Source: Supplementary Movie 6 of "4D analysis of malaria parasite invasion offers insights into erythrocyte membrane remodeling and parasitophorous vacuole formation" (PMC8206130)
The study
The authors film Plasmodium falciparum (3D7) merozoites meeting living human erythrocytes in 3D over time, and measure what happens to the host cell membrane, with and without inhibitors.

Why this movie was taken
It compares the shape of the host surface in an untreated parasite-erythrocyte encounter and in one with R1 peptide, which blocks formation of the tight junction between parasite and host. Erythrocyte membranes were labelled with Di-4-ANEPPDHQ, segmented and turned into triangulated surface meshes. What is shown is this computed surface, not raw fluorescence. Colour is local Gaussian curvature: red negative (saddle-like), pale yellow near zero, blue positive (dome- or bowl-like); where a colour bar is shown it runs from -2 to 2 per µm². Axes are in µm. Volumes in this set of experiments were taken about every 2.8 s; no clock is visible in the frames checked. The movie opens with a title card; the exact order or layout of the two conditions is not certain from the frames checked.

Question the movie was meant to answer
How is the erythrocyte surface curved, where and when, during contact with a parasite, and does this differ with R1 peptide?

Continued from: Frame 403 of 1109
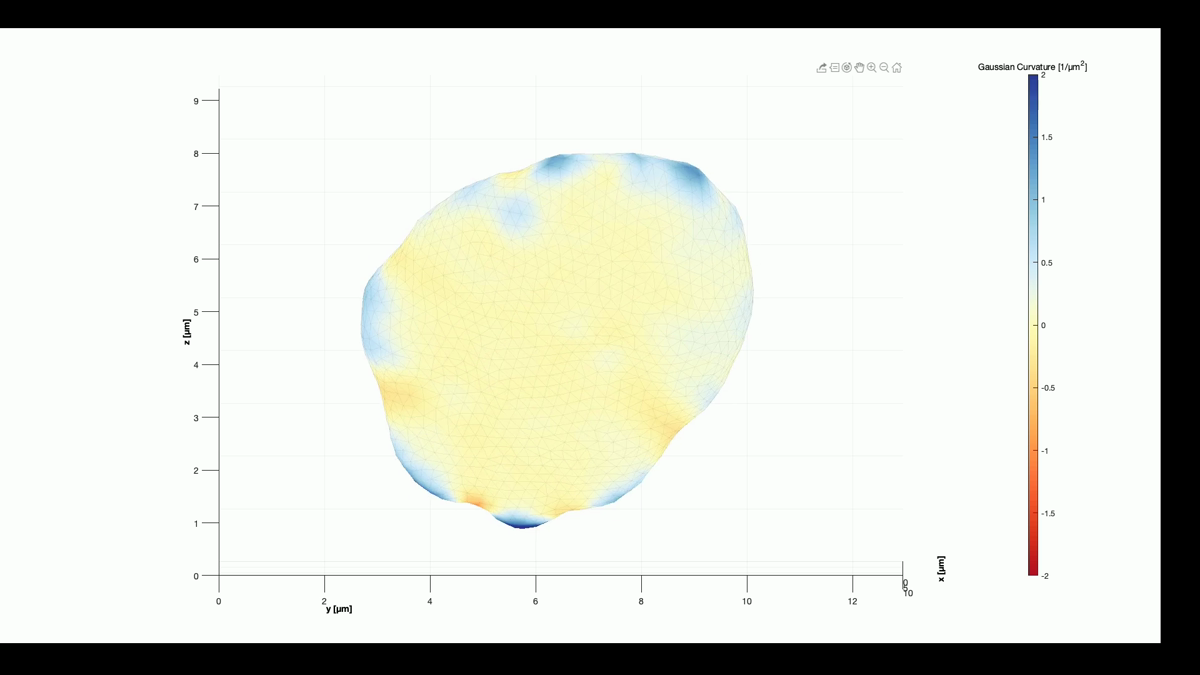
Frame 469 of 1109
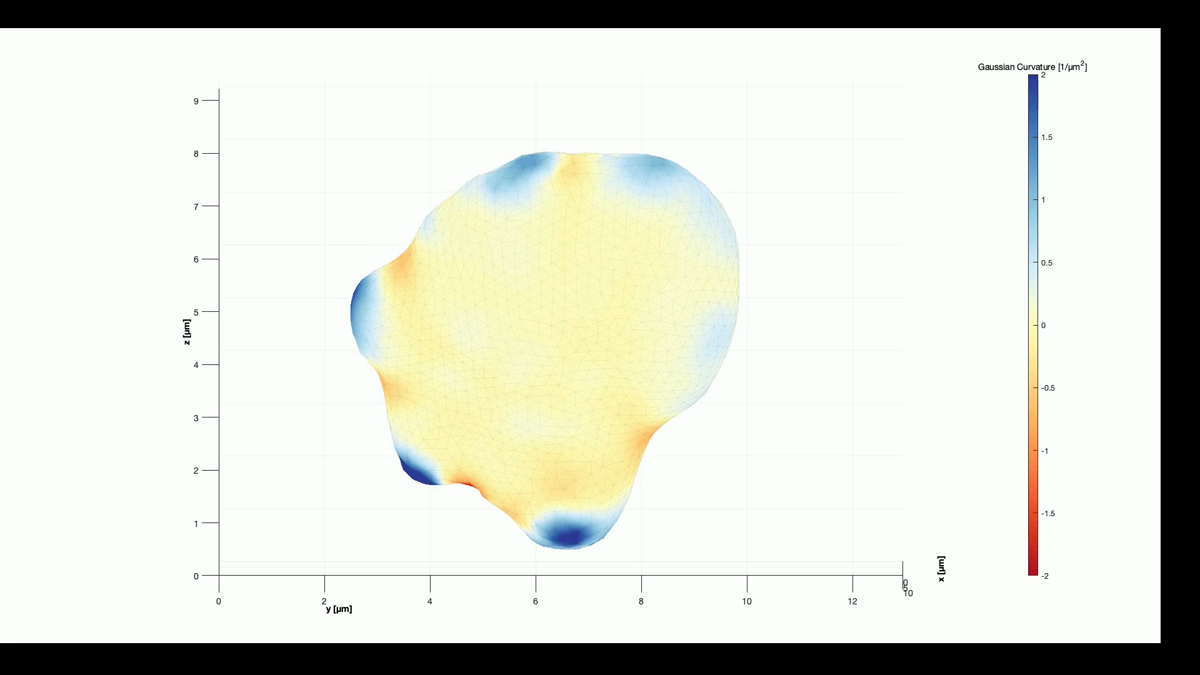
The erythrocyte's rim is now becoming lobed in a sustained way, probably the start of echinocytosis. The lower corner on one side sharpens early to about 2 per µm² and, apart from one brief softening to near 1, stays there, while the saddle beside it deepens past -1 per µm². On the other side the groove above the lower lobe also deepens, from about -0.3 to nearly -1. Such paired bending should mark outward lobes separated by grooves. Across the lower edge, the membrane is less settled: a second corner sharpens, relaxes, and then a rounded knob pushes out by 0.3–0.5 µm. The side shoulder also protrudes at the end, and a saddle divides the upper rim into two domes.

Deformation at several separated places favours a cell-wide response over another parasite. In other work calcium chelation did not prevent echinocytosis, and rhoptry lipids entering the outer leaflet were suspected instead (PMC4344246); nothing here reports either. There, echinocytosis began on average 31–38 s after entry. Here, sustained lobing comes about two minutes after the second pit closed if each volume takes 2.8 s, so this cell is late or that interval too long. My reading of the lower bumps as mere fluctuation or mesh noise now looks too dismissive, although the newest knob still has to persist. The small patch inside the upper rim merges into a rim dome without forming a pit, and the face stays nearly flat.

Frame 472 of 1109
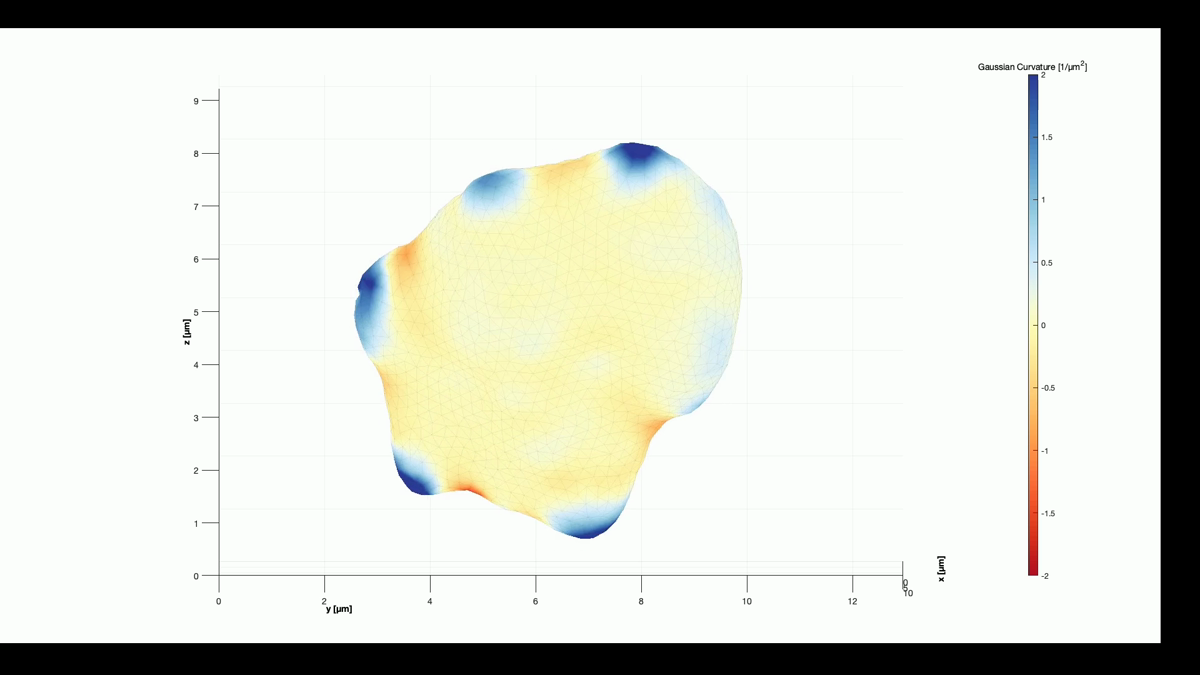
The erythrocyte's rim lobes sharpen across one apparent volume step, strengthening the case for early echinocytosis. The far upper dome rises from about 1 to beyond 2 per µm² as it pushes slightly outward, and the side shoulder tightens to about 2 at its upper end. The lower corner stays above 2 beside its saddle. The bottom knob also persists, although it retracts about 0.2 µm, shifts sideways and broadens, so this lobe is not yet fixed.

Several bulges separated by saddles now crowd one part of the rim, while the opposite edge stays smooth and the face nearly flat. In other work, echinocytosis often starts as a crenated disc before spicules cover the cell. Probably the outer leaflet has gained area relative to the inner one, or calcium has altered the skeleton, with spectrin's shear resistance limiting lobe size. The mesh cannot distinguish these causes, and no necked pit suggests another entry.

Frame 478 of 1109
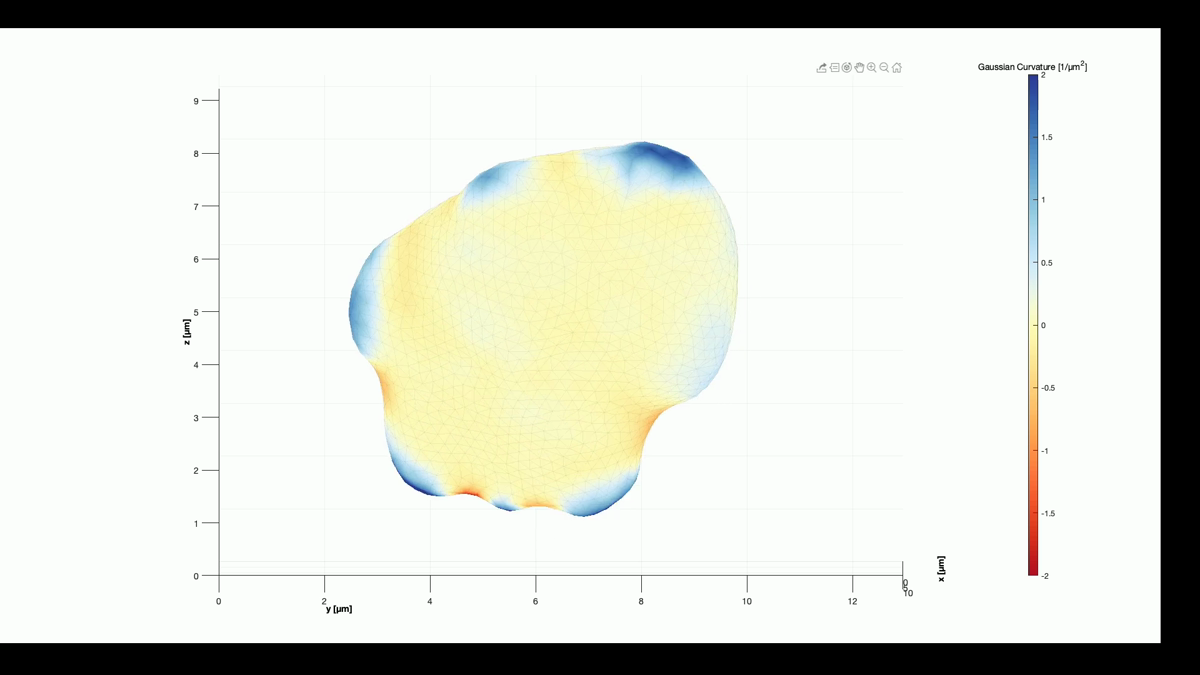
The erythrocyte keeps its lobed outline, but most lobes soften in what looks like a single volume step, so the crenation is not advancing steadily. The side shoulder relaxes from about 2 to near 1 per µm² and its upper saddle fades. The lower corner flattens, and the bottom knob retracts about 0.4 µm. The far upper dome instead spreads along the rim while staying near 2.

The lobes nevertheless remain at much the same places, separated by the same grooves, and the saddle beside the lower corner still exceeds -1 per µm². Along the bottom, a small new bump now lies between two saddles, dividing that edge more finely. Probably the skeleton and bilayer hold a crenated shape while each lobe's height still fluctuates, although the smallest bump is close to mesh noise. My earlier case from sharpening was overstated: persistence of position is the better evidence for early echinocytosis. The face remains nearly flat, with no entry pit.

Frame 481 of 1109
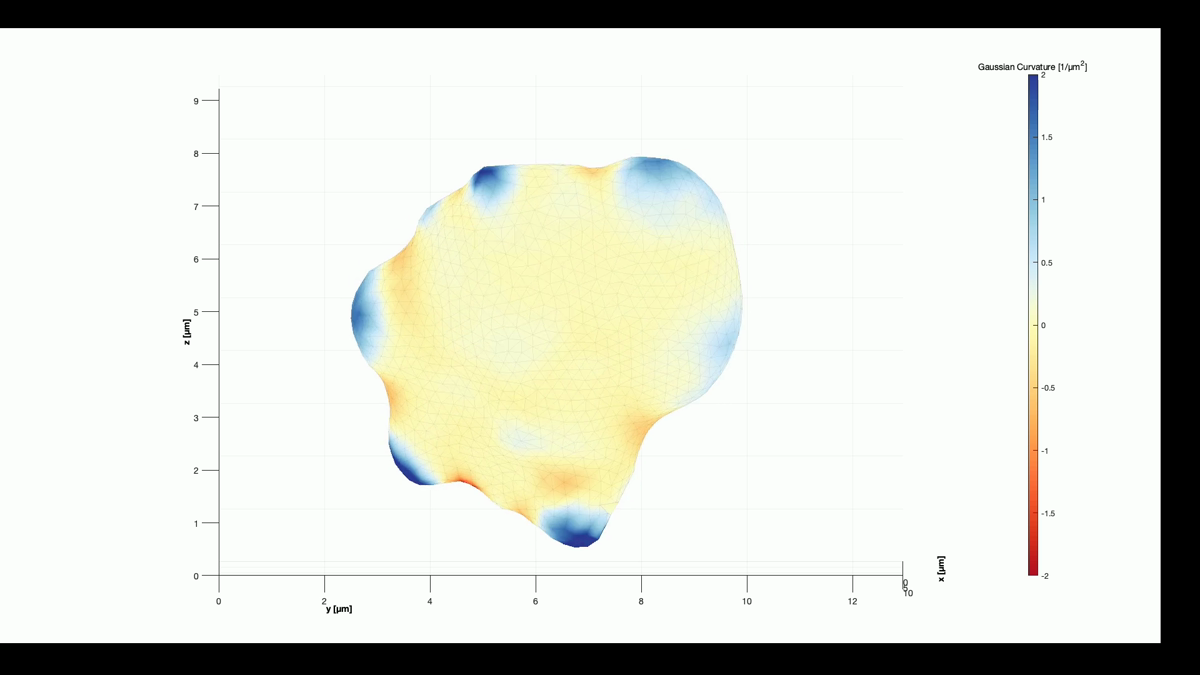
The erythrocyte re-extends its lobes in one apparent volume step and then holds, which supports early crenation at semi-fixed sites. The bottom knob pushes out about 0.6 µm and sharpens from roughly 1 to beyond 2 per µm². A saddle near -0.5 now lies across the face behind it, so the knob is probably also bending the broad face at its base, more like a projection than a wavy edge. A pit for a third parasite is unlikely, because the bulge is visibly outward.

The lower corner and side shoulder tighten too, and the saddle above the shoulder returns. The upper dome nearer the shoulder rises to about 2 while the far one relaxes and retracts slightly. Lobes changing in opposite directions suggest that bending is being redistributed within one connected membrane and skeleton, though axial blur could exaggerate the bottom knob. The small bump between the lower lobes has vanished, so the finer division of that edge I described was transient.

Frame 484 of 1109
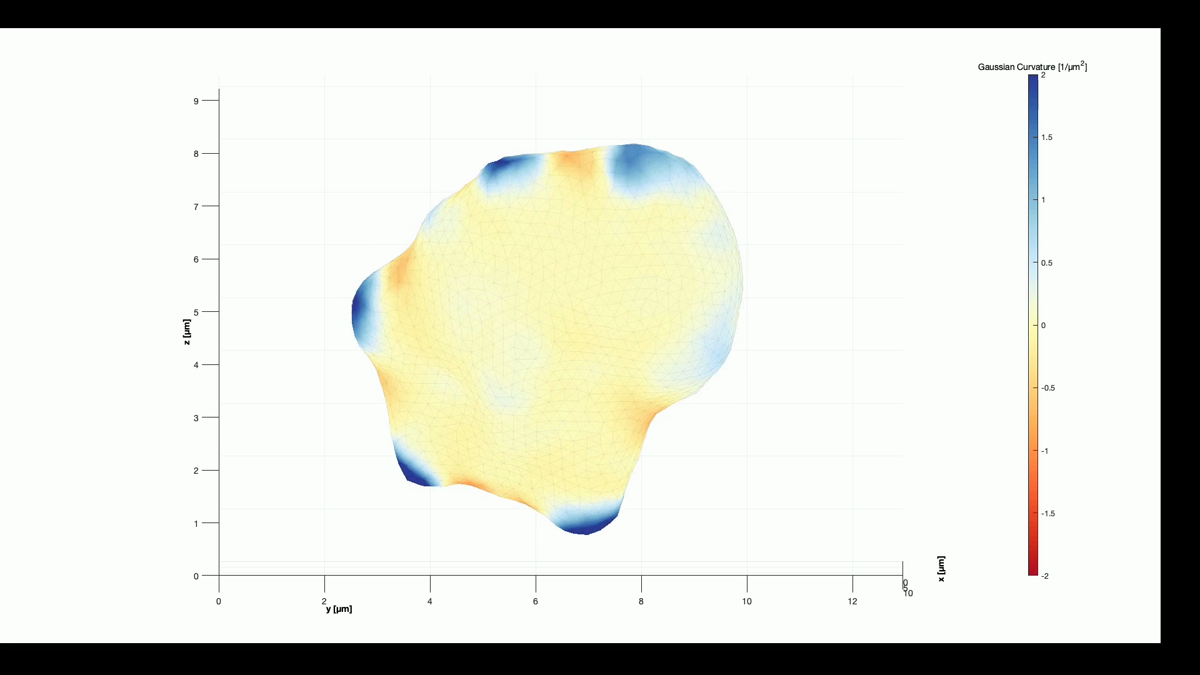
The erythrocyte keeps its crenated outline while the lobes readjust in one apparent volume step and then hold. The side shoulder tightens to about 2 per µm², and the lower corner stays above 2 in almost the same place, so these lobes now look the most stable. The bottom knob instead retracts about 0.25 µm and broadens, and the saddle on the face behind it disappears. My inference that the knob was bending the broad face at its base therefore holds only for a passing state.

The upper rim rises by a similar amount, its two domes draw closer, and the saddle between them strengthens to about -0.5. This is not simply the whole cell shifting along z, because the side lobes barely move. Probably membrane and skeleton are still trading curvature between neighbouring lobes, with echinocytosis neither advancing nor reversing, though axial mesh error could contribute at both ends. No necked pit appears on the face.

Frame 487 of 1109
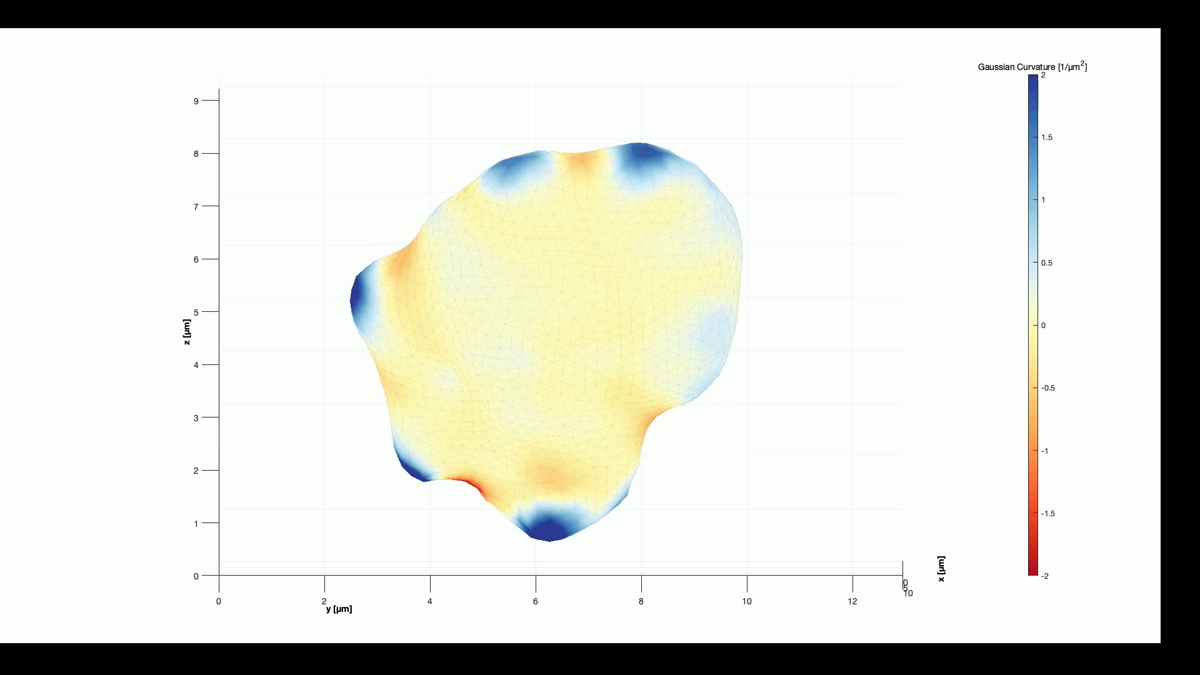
The erythrocyte sharpens its bottom lobe again in one apparent volume step, and the broad face bends with it, as at the base of a projection. The knob extends only about 0.15 µm, but its peak shifts roughly 0.7 µm toward the lower corner and stays above 2 per µm², leaving a weaker convex shoulder where its far side had been. A saddle of about -0.5 returns on the face behind it, and the groove beside the lower corner deepens past -1. I called that face saddle a passing state, but its return alongside a sharper knob suggests the two are coupled.

Saddles behind and beside the knob are what a forming spicule's base should show, yet they do not encircle it and the peak still wanders, so it is probably not anchored by the skeleton. The side lobes stay nearly in place, while the two upper domes again change in opposite directions, the far one tightening. Crenation persists without clearly advancing, and no entry pit appears.

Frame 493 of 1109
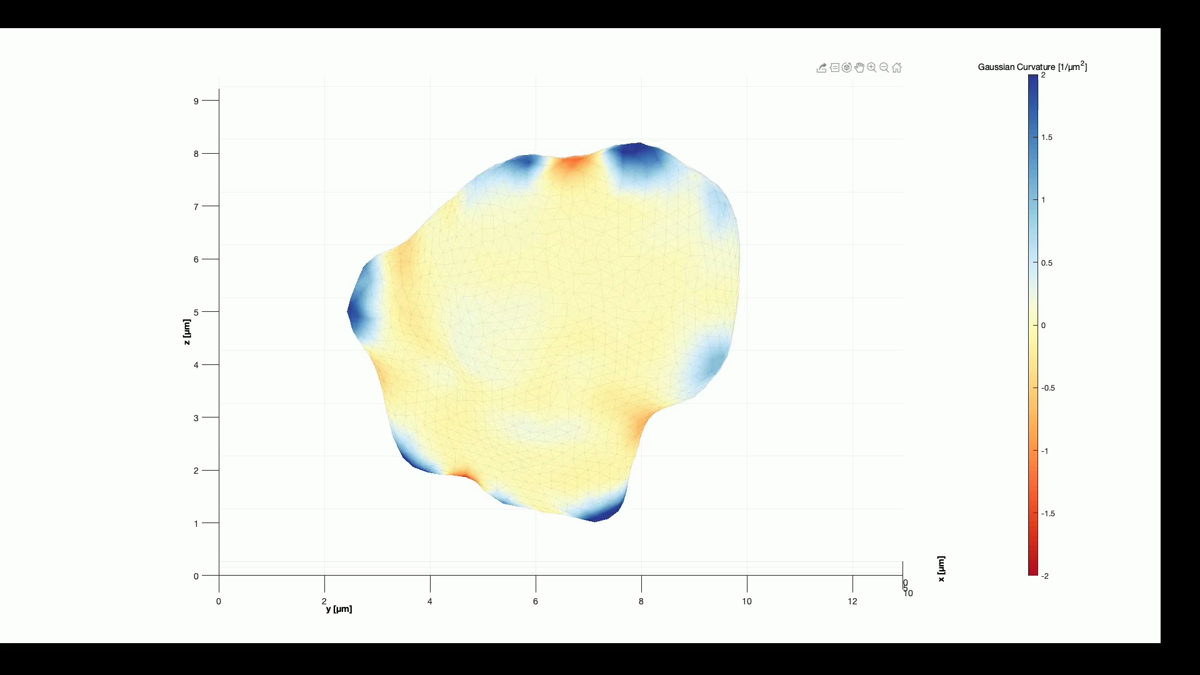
The erythrocyte's bottom lobe jumps back in one apparent volume step and then holds, so it is still not anchored like a mature spicule. Its peak moves about 0.9 µm away from the lower corner, roughly undoing the previous shift, and the edge it leaves retracts about 0.5 µm. The saddle behind it disappears although the new peak stays above 2 per µm². I linked that saddle to a sharper knob, but it seems to depend more on how far the knob projects and where.

Elsewhere crenation tightens: the saddle between the upper domes deepens to about -1 as the far dome sharpens, and the formerly smooth opposite edge gains a dome near 1 above its persistent saddle. Lobing may therefore be spreading around the rim, as a cell-wide change in bilayer or skeletal stress would predict, but the new dome must persist. The alternating bottom peak could also be mesh instability at that z extreme. No entry pit appears.

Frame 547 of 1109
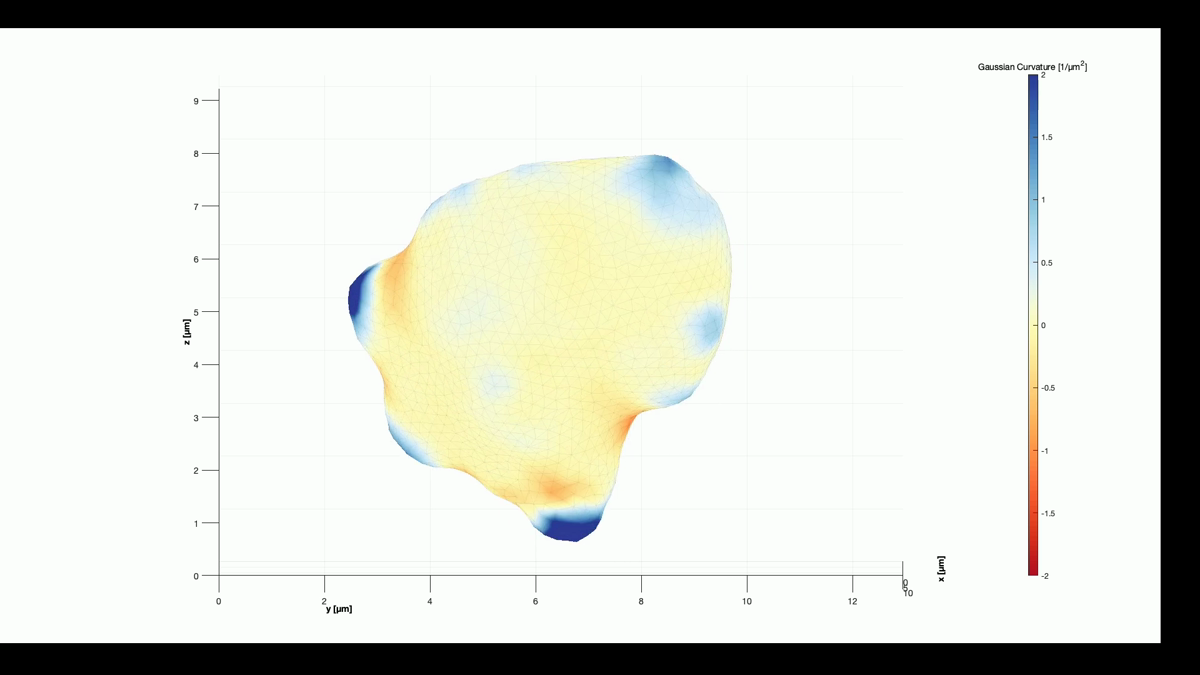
The erythrocyte rearranges its crenation rather than extending it around the rim: one side projection consolidates while other lobes weaken. The side shoulder, after one brief softening, stays in place and tightens beyond 2 per µm², and the saddle along its inner base strengthens to about -0.6. It is now the best candidate for a projection stabilised by local bilayer or skeletal stress, although that saddle does not visibly encircle it.

On the upper rim, the saddle first deepens past -1, then it and the nearer dome fade, leaving one softer dome at the far shoulder. The opposite-edge dome sharpens to about 1.5, then weakens below 1 and drifts about 0.7 µm, so my suggestion that lobing was spreading is only partly supported. The groove beside the lower corner also smooths away.

The bottom knob does not move once but repeatedly: it pushes out and snaps back within a volume or two at least twice before its last extension of about 0.8 µm. Between excursions the lower edge settles higher each time, retreating by roughly half a micrometre, so the outline is shrinking from below. A face saddle returns behind the knob at its larger extensions, supporting a link with how far it projects. Such recurrent excursions at a z extreme could be a compliant membrane recoiling or mesh instability. No necked pit appears on the face.

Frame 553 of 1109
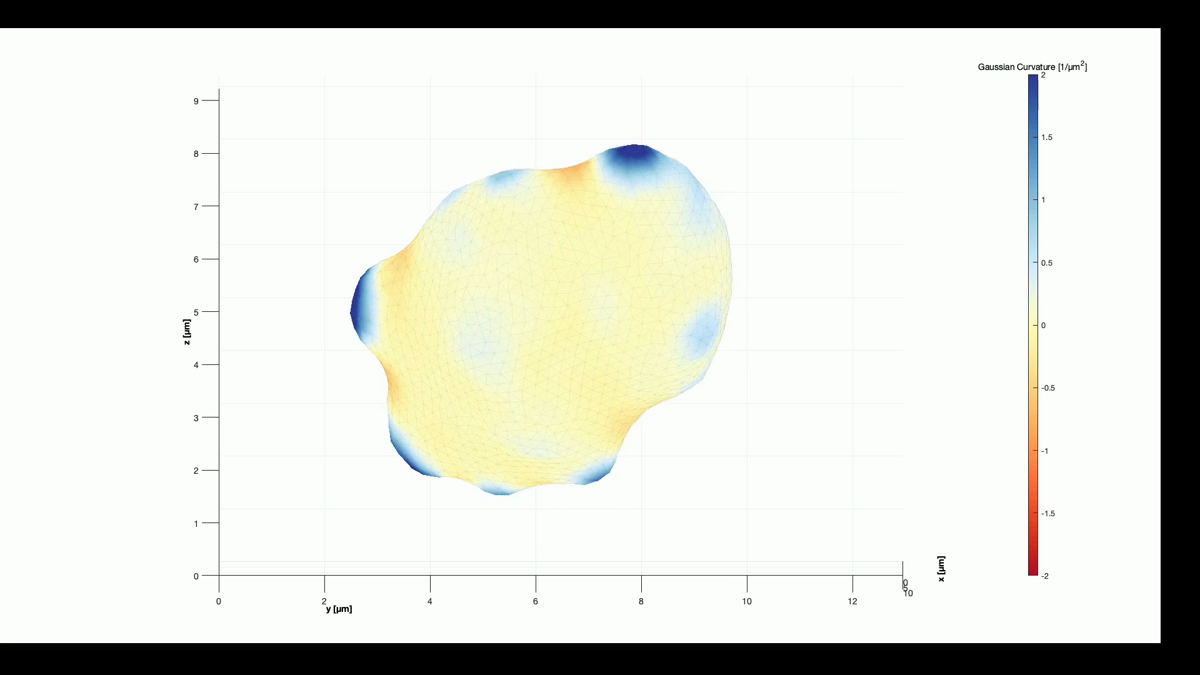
The erythrocyte loses its long bottom projection in one apparent volume step and then holds a more evenly scalloped rim. The knob retracts about 1 µm, leaving three low domes along that edge, including the lower corner, which sharpens to nearly 2 per µm². The saddle on the face behind the knob vanishes and the one on its flank relaxes from about -1 to near -0.4, so both depended on how far the knob projected. Such a brief excursion is not a mature spicule; elastic recoil fits, as does mesh error at this z extreme.

The far upper dome meanwhile tightens beyond 2, and the saddle and weaker dome beside it return, so the upper lobing I called lost had only faded. The side shoulder stays near 2 in almost the same place although its inner saddle weakens, and the opposite-edge dome persists. Lobes recurring around much of the rim support a crenated disc, probably set by cell-wide bilayer or skeletal stress, with individual heights still fluctuating. The face stays nearly flat, without a pit.

